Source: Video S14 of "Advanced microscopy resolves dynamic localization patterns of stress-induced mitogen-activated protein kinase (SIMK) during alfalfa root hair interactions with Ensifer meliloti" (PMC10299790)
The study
The authors image stress-induced MAP kinase (SIMK) in alfalfa (Medicago sativa) root hairs meeting the symbiotic bacterium Ensifer meliloti, in plants with altered SIMK levels, to learn where the kinase is during early infection.

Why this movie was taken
It adds an intensity measurement to a light-sheet time-lapse of a root hair during bacterial attachment. The plant constitutively expresses GFP-tagged SIMK (35S::GFP:SIMK; green) and was inoculated with mRFP-labelled bacteria 3–4 days earlier; the bacterial channel is not seen in the frames checked. The video appears to be a recording of a ZEN software screen. Right: the root hair, with a red arrow marking the measured line. Left: GFP intensity against distance (µm) along that line. The caption mentions the nucleus and the infection site; neither is labelled on screen. Stacks were taken every 2 min for 80–120 min; no clock is readable and playback is not real time. Shifts of the whole screen or the software's time slider are not biology.

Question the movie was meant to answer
How does the GFP–SIMK signal along the line behave over the recording?

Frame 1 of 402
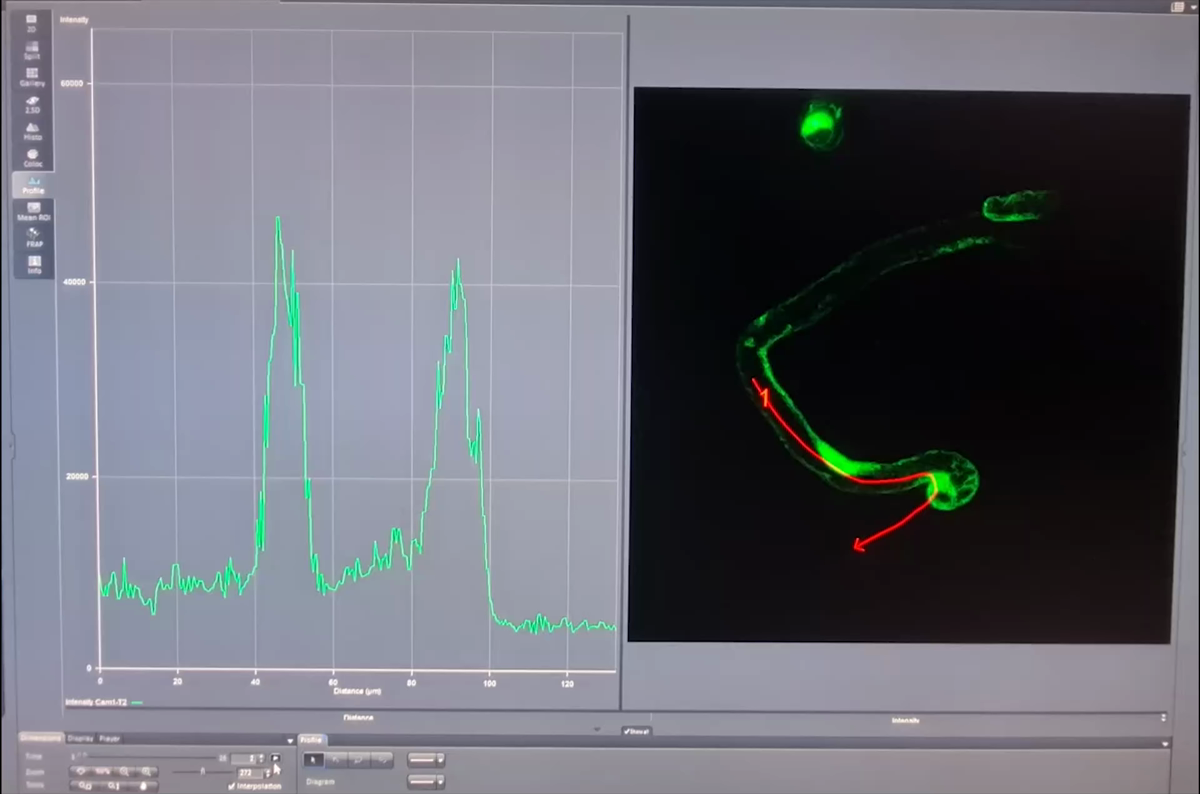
A root hair is one tubular outgrowth of an epidermal cell, with a thin layer of cytoplasm surrounding a large central vacuole. When rhizobia attach, their Nod factors redirect tip growth so that the hair curls around them; in other legume studies, the nucleus and dense cytoplasm then accompany formation of the infection thread. SIMK is a MAP kinase that relays such signals. Because the 35S promoter drives GFP–SIMK constitutively, brightness here mainly reports where the protein accumulates, not whether the kinase is active.

This hair is already bent, with a swollen, hooked tip, consistent with a response to bacteria, although none are visible. GFP–SIMK lines the periphery in thin cytoplasm and leaves the vacuolar interior dark. It concentrates in two places: a spindle-shaped body against the inner wall of the shank, probably the nucleus, and a compact patch inside the hook, probably the infection site. Along the line these give peaks of about 47,000 near 46 µm and 42,000 near 92 µm, against roughly 10,000 in the shank between and before them and 4,500–5,000 outside the cell. The two pools thus start nearly equal. The recording will test whether they hold steady, shift or exchange dominance, though thicker cytoplasm alone could also brighten the tip patch.

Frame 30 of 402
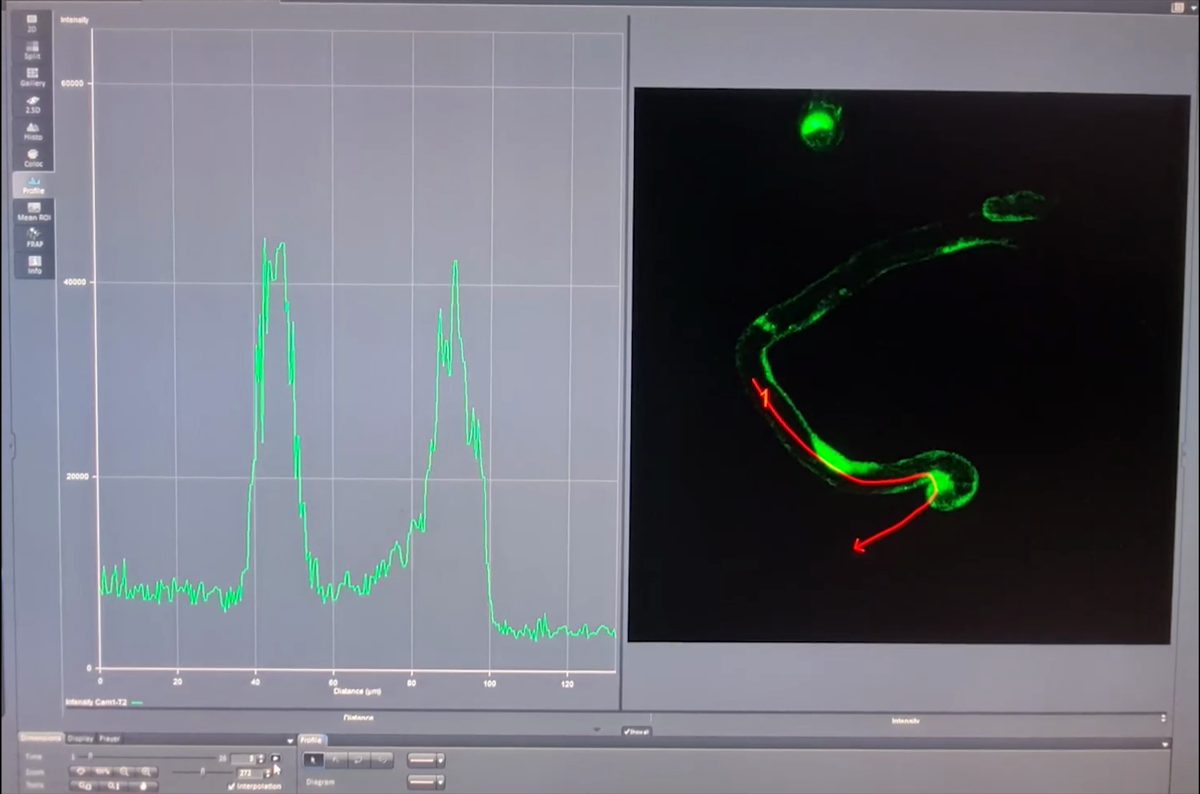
GFP–SIMK stays concentrated in the same two pools, while the cytoplasm carrying it rearranges around them. The image changes only once in this interval, so this is one jump between stacks, probably a few minutes or less of real time. The shank body, probably the nucleus, now gives a broad peak near 44,500 between 43 and 48 µm, and both its flanks lie about 2–4 µm closer to the hair base. The edge of the cell at the hook still falls near 100 µm, so the body probably moved or reshaped within a stationary hair; in root hairs, actin and motors commonly position the nucleus.

The hook patch holds at about 42,000, but its internal dark spaces have changed and a strand now reaches toward the outer wall. Cytoplasm beyond the bend has also regrouped into new bright clumps, as expected from streaming. Neither pool shows a clear gain of SIMK: such small height differences could come from the moving nucleus crossing a fixed line.

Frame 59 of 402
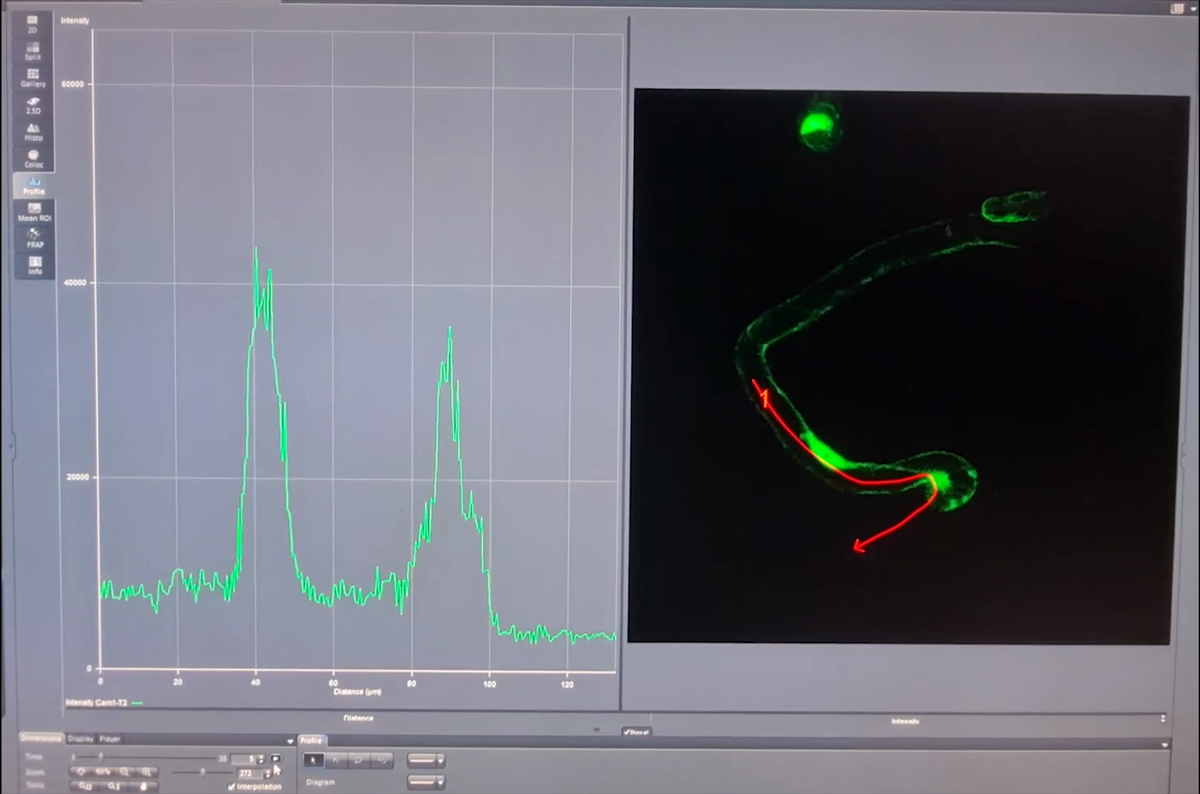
The nucleus-like body keeps migrating along the inner wall toward the hair base, away from the infected-looking tip, while the hook patch loses some GFP–SIMK signal on the line. Three stack changes put this at about 6 minutes. Both flanks of the body's peak shift roughly 3 µm baseward, with its main spikes now at 40–44 µm, while the cell edge stays near 100 µm. Continued movement in one direction supports active positioning, probably along actin, over random jitter.

The hook peak falls from about 42,000 to 33,000 in the first step, then stays near 35,000, whereas the shank body fluctuates between about 43,000 and 47,000. Bleaching should dim both, so local cytoplasmic rearrangement is more likely: the patch has become more compact, with dark, probably vacuolar, space beside it. The clumps at the shank bend have also dispersed, consistent with streaming. The two pools are no longer equal, but neither has gained SIMK, and export from the hook cannot be inferred from one line.

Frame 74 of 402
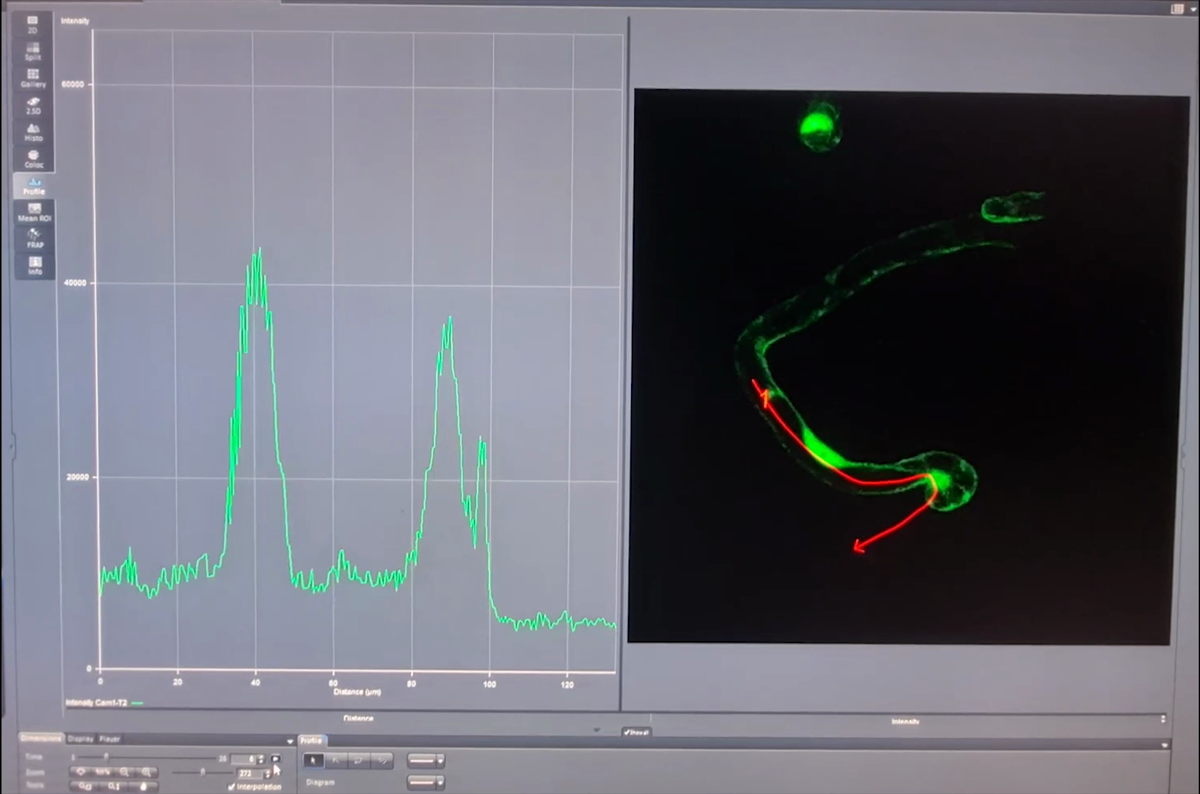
The probable nucleus keeps advancing toward the hair base, and more of it now lies along the line, while cytoplasm in the hook regroups against the cell edge. Only one stack change occurs, about 2 minutes. The leading flank of the body's peak moves about 2–3 µm baseward but its trailing flank only about 1 µm, and its maximum stays near 43,500. This need not mean stretching: a companion whole-stack recording of this hair shows the body staying about 23 µm long across this step, so it is probably sliding or tilting onto a line that only grazes it. Actin and motors could drive the slide.

The hook patch holds near 36,000, so its earlier loss is not continuing. At the hook's edge, the former shoulder of about 16,000–18,000 becomes a separate, narrow peak of about 24,000 near 98 µm, probably a thickened layer or strand of cortical cytoplasm separated from the patch by a dimmer gap. Signal outside the cell also rises by roughly 1,000, so only this larger edge gain suggests local GFP–SIMK redistribution; recruitment to the membrane is not shown.

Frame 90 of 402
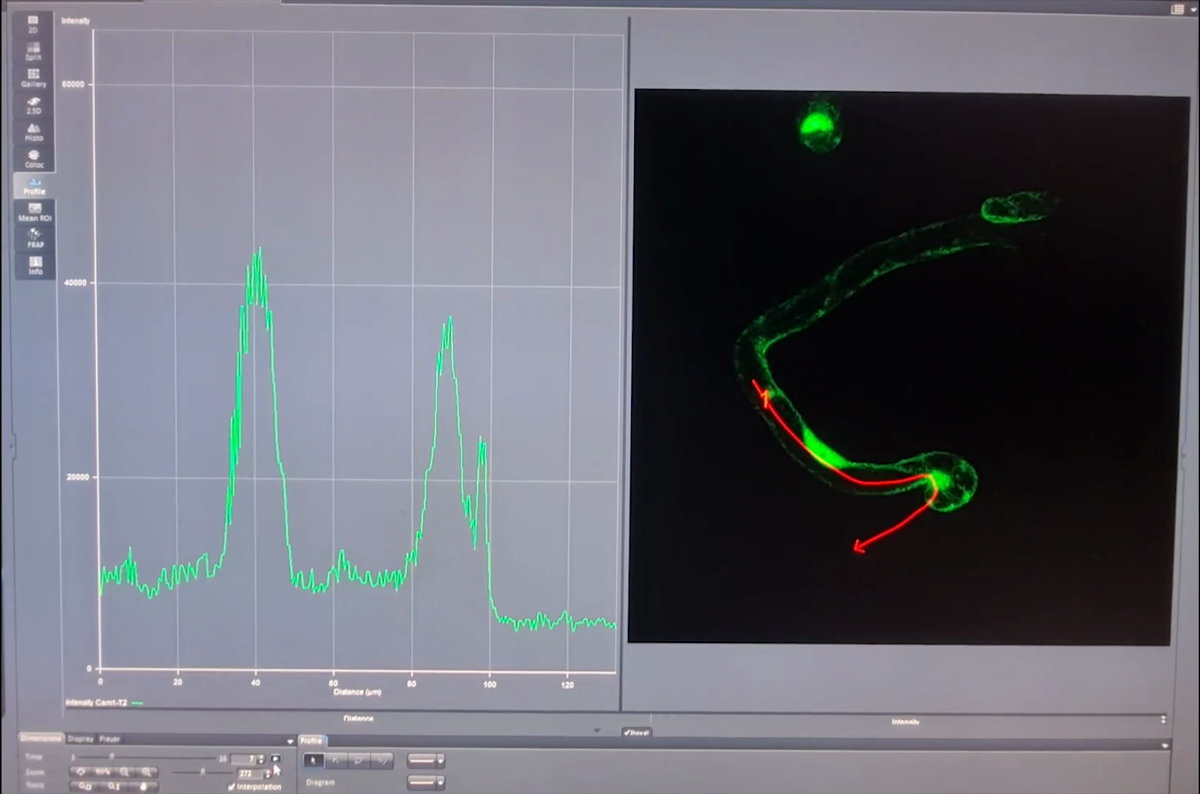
No new biology can be read here. The trace repeats down to its smallest spikes, with the probable nucleus near 43,500 around 40 µm, the hook patch near 36,000 around 90 µm and the edge layer near 24,000. The hair image and the time control are also unchanged, so one stack, a single instant of the hair's life, is being held on screen.

Streaming cytoplasm would not reproduce such fine detail in a fresh stack. The flat curve therefore cannot show that the nucleus has stopped or that either GFP–SIMK pool is stable; the next stack must show whether the body's baseward movement continues and whether the edge layer persists.

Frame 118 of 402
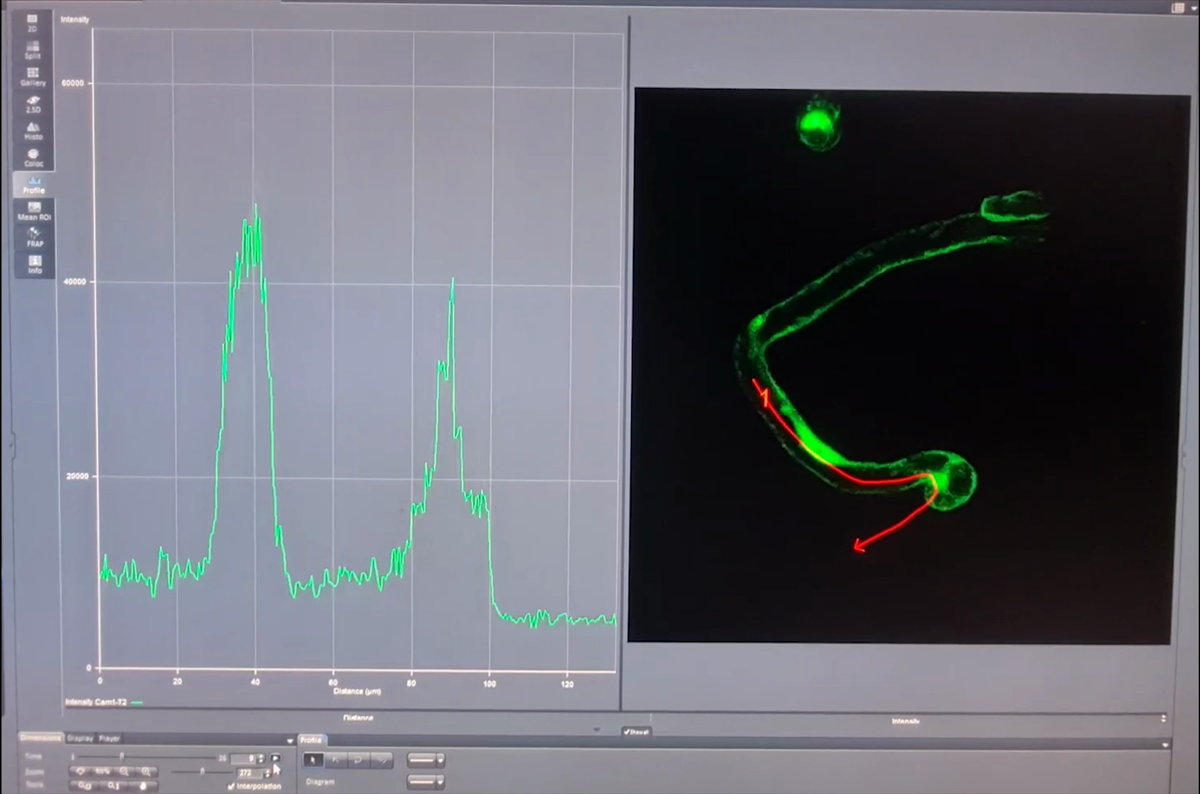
The probable nucleus resumes its baseward creep along the inner wall while streaming cytoplasm reorganises around it over three new profiles, roughly 4–6 minutes. Its leading flank gains about 3 µm and its trailing flank 1–2 µm, so it is again lengthening as it moves. A tapering band of GFP–SIMK-rich cytoplasm now runs ahead of it toward the shank bend, where a bright mass has gathered, perhaps following the actin tracks that position the nucleus.

The body's maximum rises to about 52,000, then falls to 48,000. This reversal fits the body shifting across the line better than steady SIMK import. The hook reaches about 40,000, but only as a narrow spike, as dark, probably vacuolar, spaces open between its strands; no net gain follows. The edge peak dips, recovers, then merges into an 18,000 shoulder, so the gain noted earlier was probably passing cytoplasm, not lasting recruitment. A 20,000 peak near 26 µm likewise lasts one profile.

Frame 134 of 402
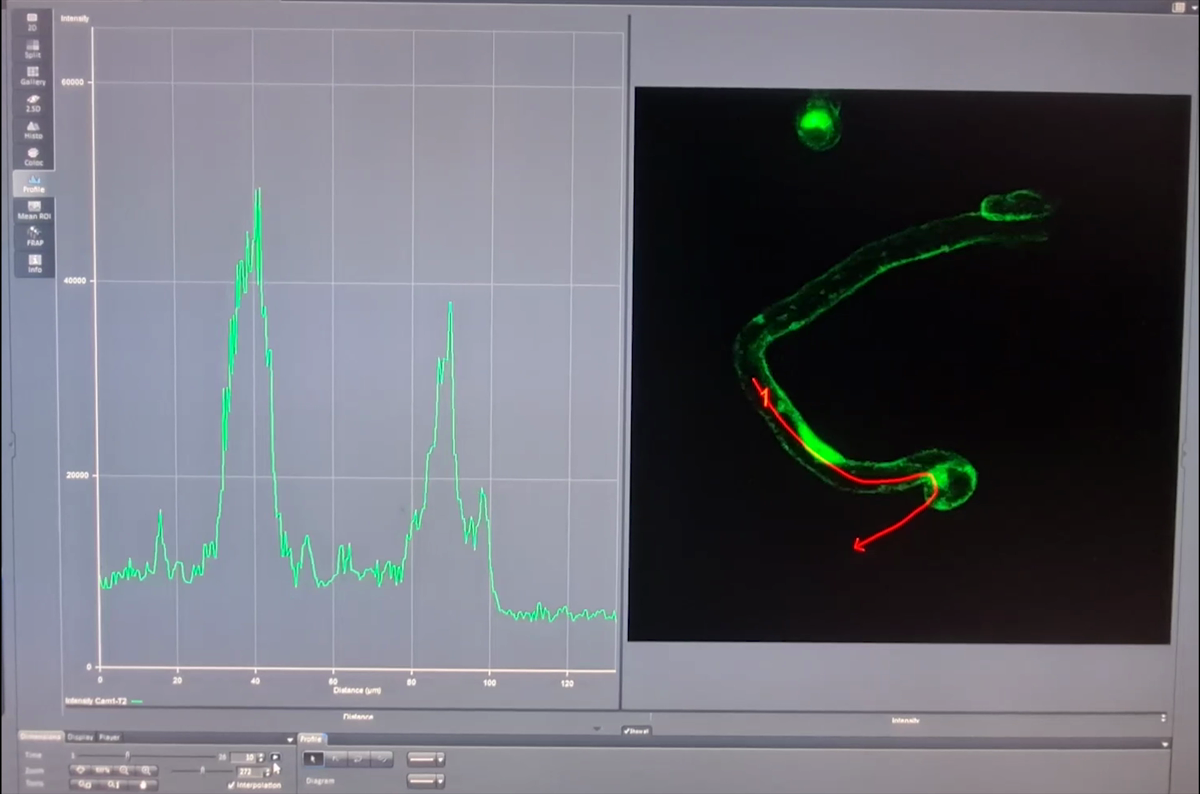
The probable nucleus pauses its baseward creep while cytoplasm keeps streaming past it. Only one new profile appears, at the very end, so this is probably about 2 minutes. The body's leading flank slips back about 1 µm and its trailing flank barely moves, so the stretch seen earlier relaxes slightly. Its maximum, 49,500 near 41 µm, is within its usual fluctuation and gives no sign of SIMK import.

The bright mass at the shank bend has mostly dispersed, and the lining of the shank beyond it is now thinner and more broken. This weakens my earlier suggestion that the mass was linked to nuclear movement; it was more likely passing cytoplasm. Small peaks of about 16,500 near 16 µm and 13,500 near 53 µm probably have the same origin.

The hook patch holds near 38,000. The edge layer stands out again near 98 µm, but at about 18,500 it matches the earlier shoulder: the gap beside it has dimmed to about 13,000, perhaps as cytoplasm thinned there, so the membrane has not gained SIMK.

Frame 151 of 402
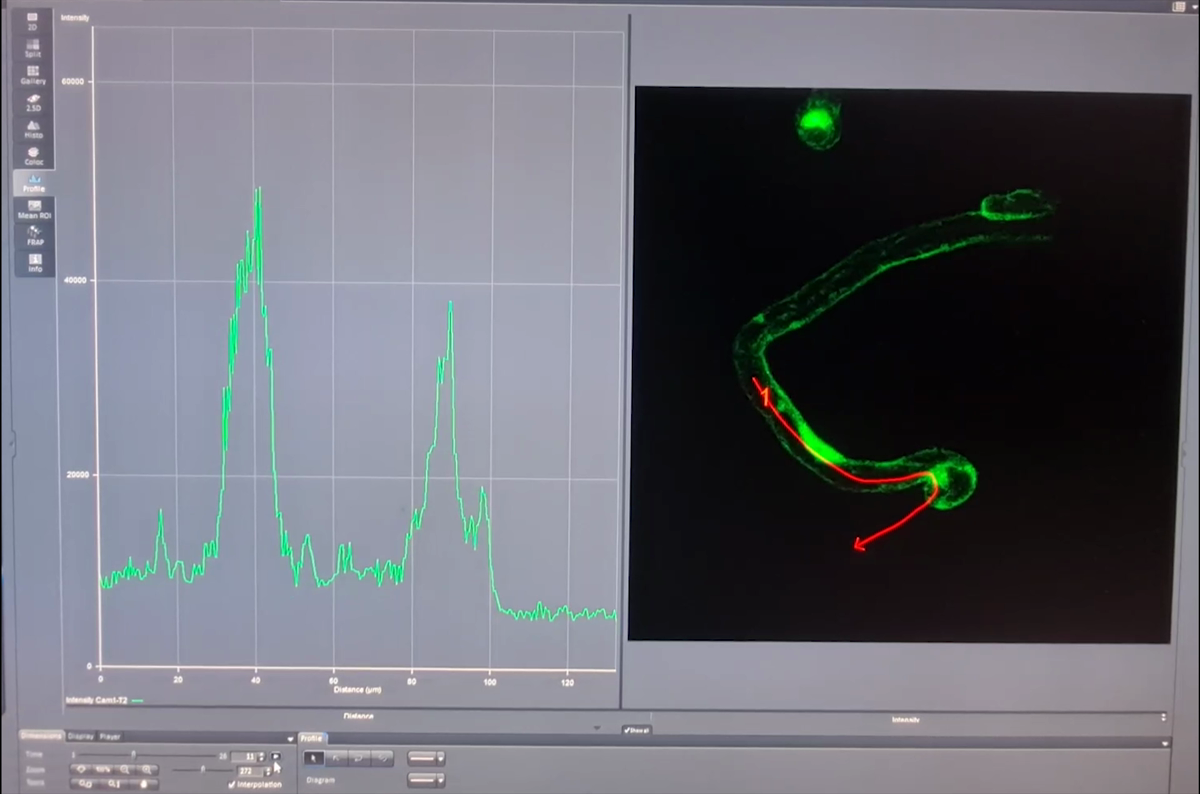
No new GFP–SIMK behaviour can be read here: the profile repeats down to its smallest spikes, with the probable nucleus still near 49,500 at 41 µm, the hook patch near 38,000 and the edge layer near 18,500. The hair image is held as well, with the same strands around the dark, probably vacuolar, space in the hook and the same flecks of cytoplasm in the far shank.

As before, streaming cytoplasm could not reproduce such detail in a fresh stack, so this is one instant held on screen. The body's unchanged position is therefore no evidence that its pause continues, and the unchanged peaks say nothing about whether either pool is stable; the next stack is needed to test both.

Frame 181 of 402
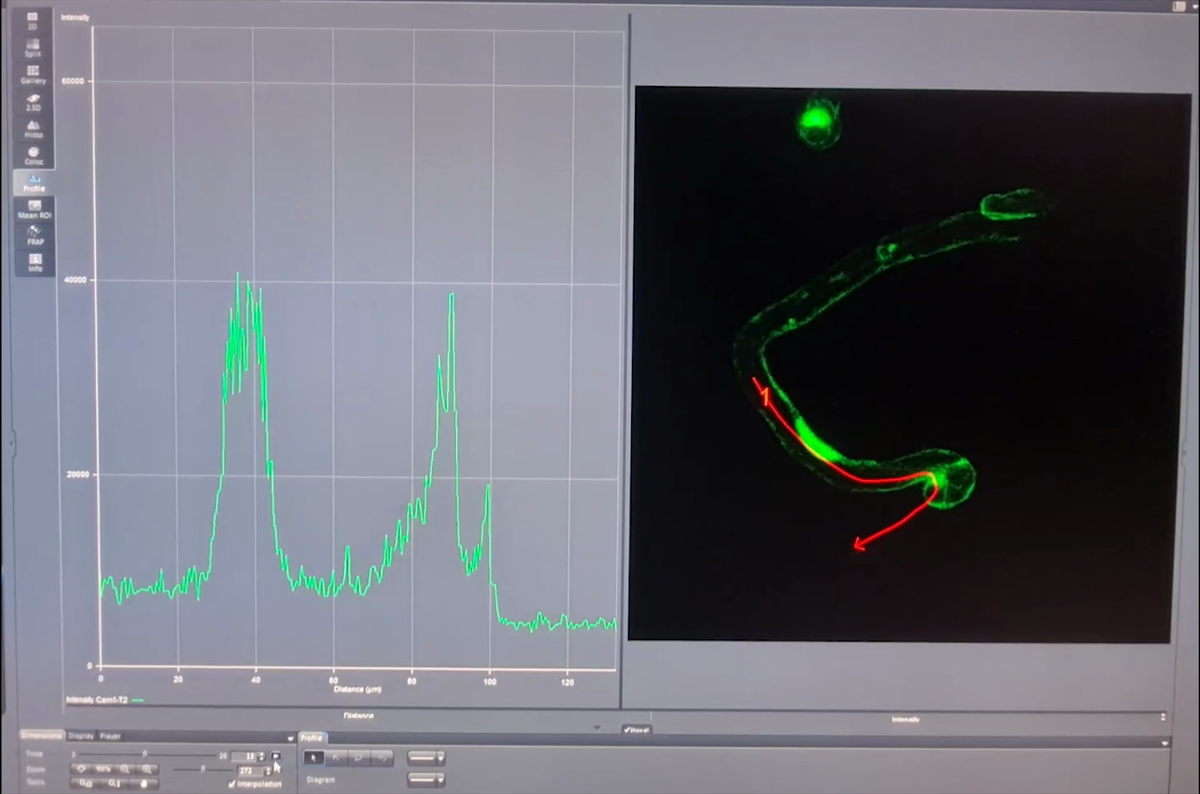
The probable nucleus edges baseward again while its GFP–SIMK peak falls, so the two pools are nearly level once more. Two new profiles appear, about 4 minutes apart from the last reading. Both flanks of the body shift only about 1–1.5 µm, so any pause was brief and it now moves with little stretching. Its peak drops from 49,500 to about 46,500, then to a jagged plateau near 41,000, while the hook stays at 36,500–39,000. Bleaching should dim both; more likely the line now grazes the body, which lies mostly toward the inner wall, though some SIMK loss cannot be excluded.

Cytoplasm meanwhile spreads back from the hook into its neck, forming a ramp of about 12,000–19,000 between 72 and 85 µm. The edge layer rises to about 26,500, then returns to 19,000, again fitting passing cytoplasm rather than lasting membrane recruitment. Beyond the bend, a small ring-like clump appears, probably cytoplasm around a dark compartment carried by streaming.

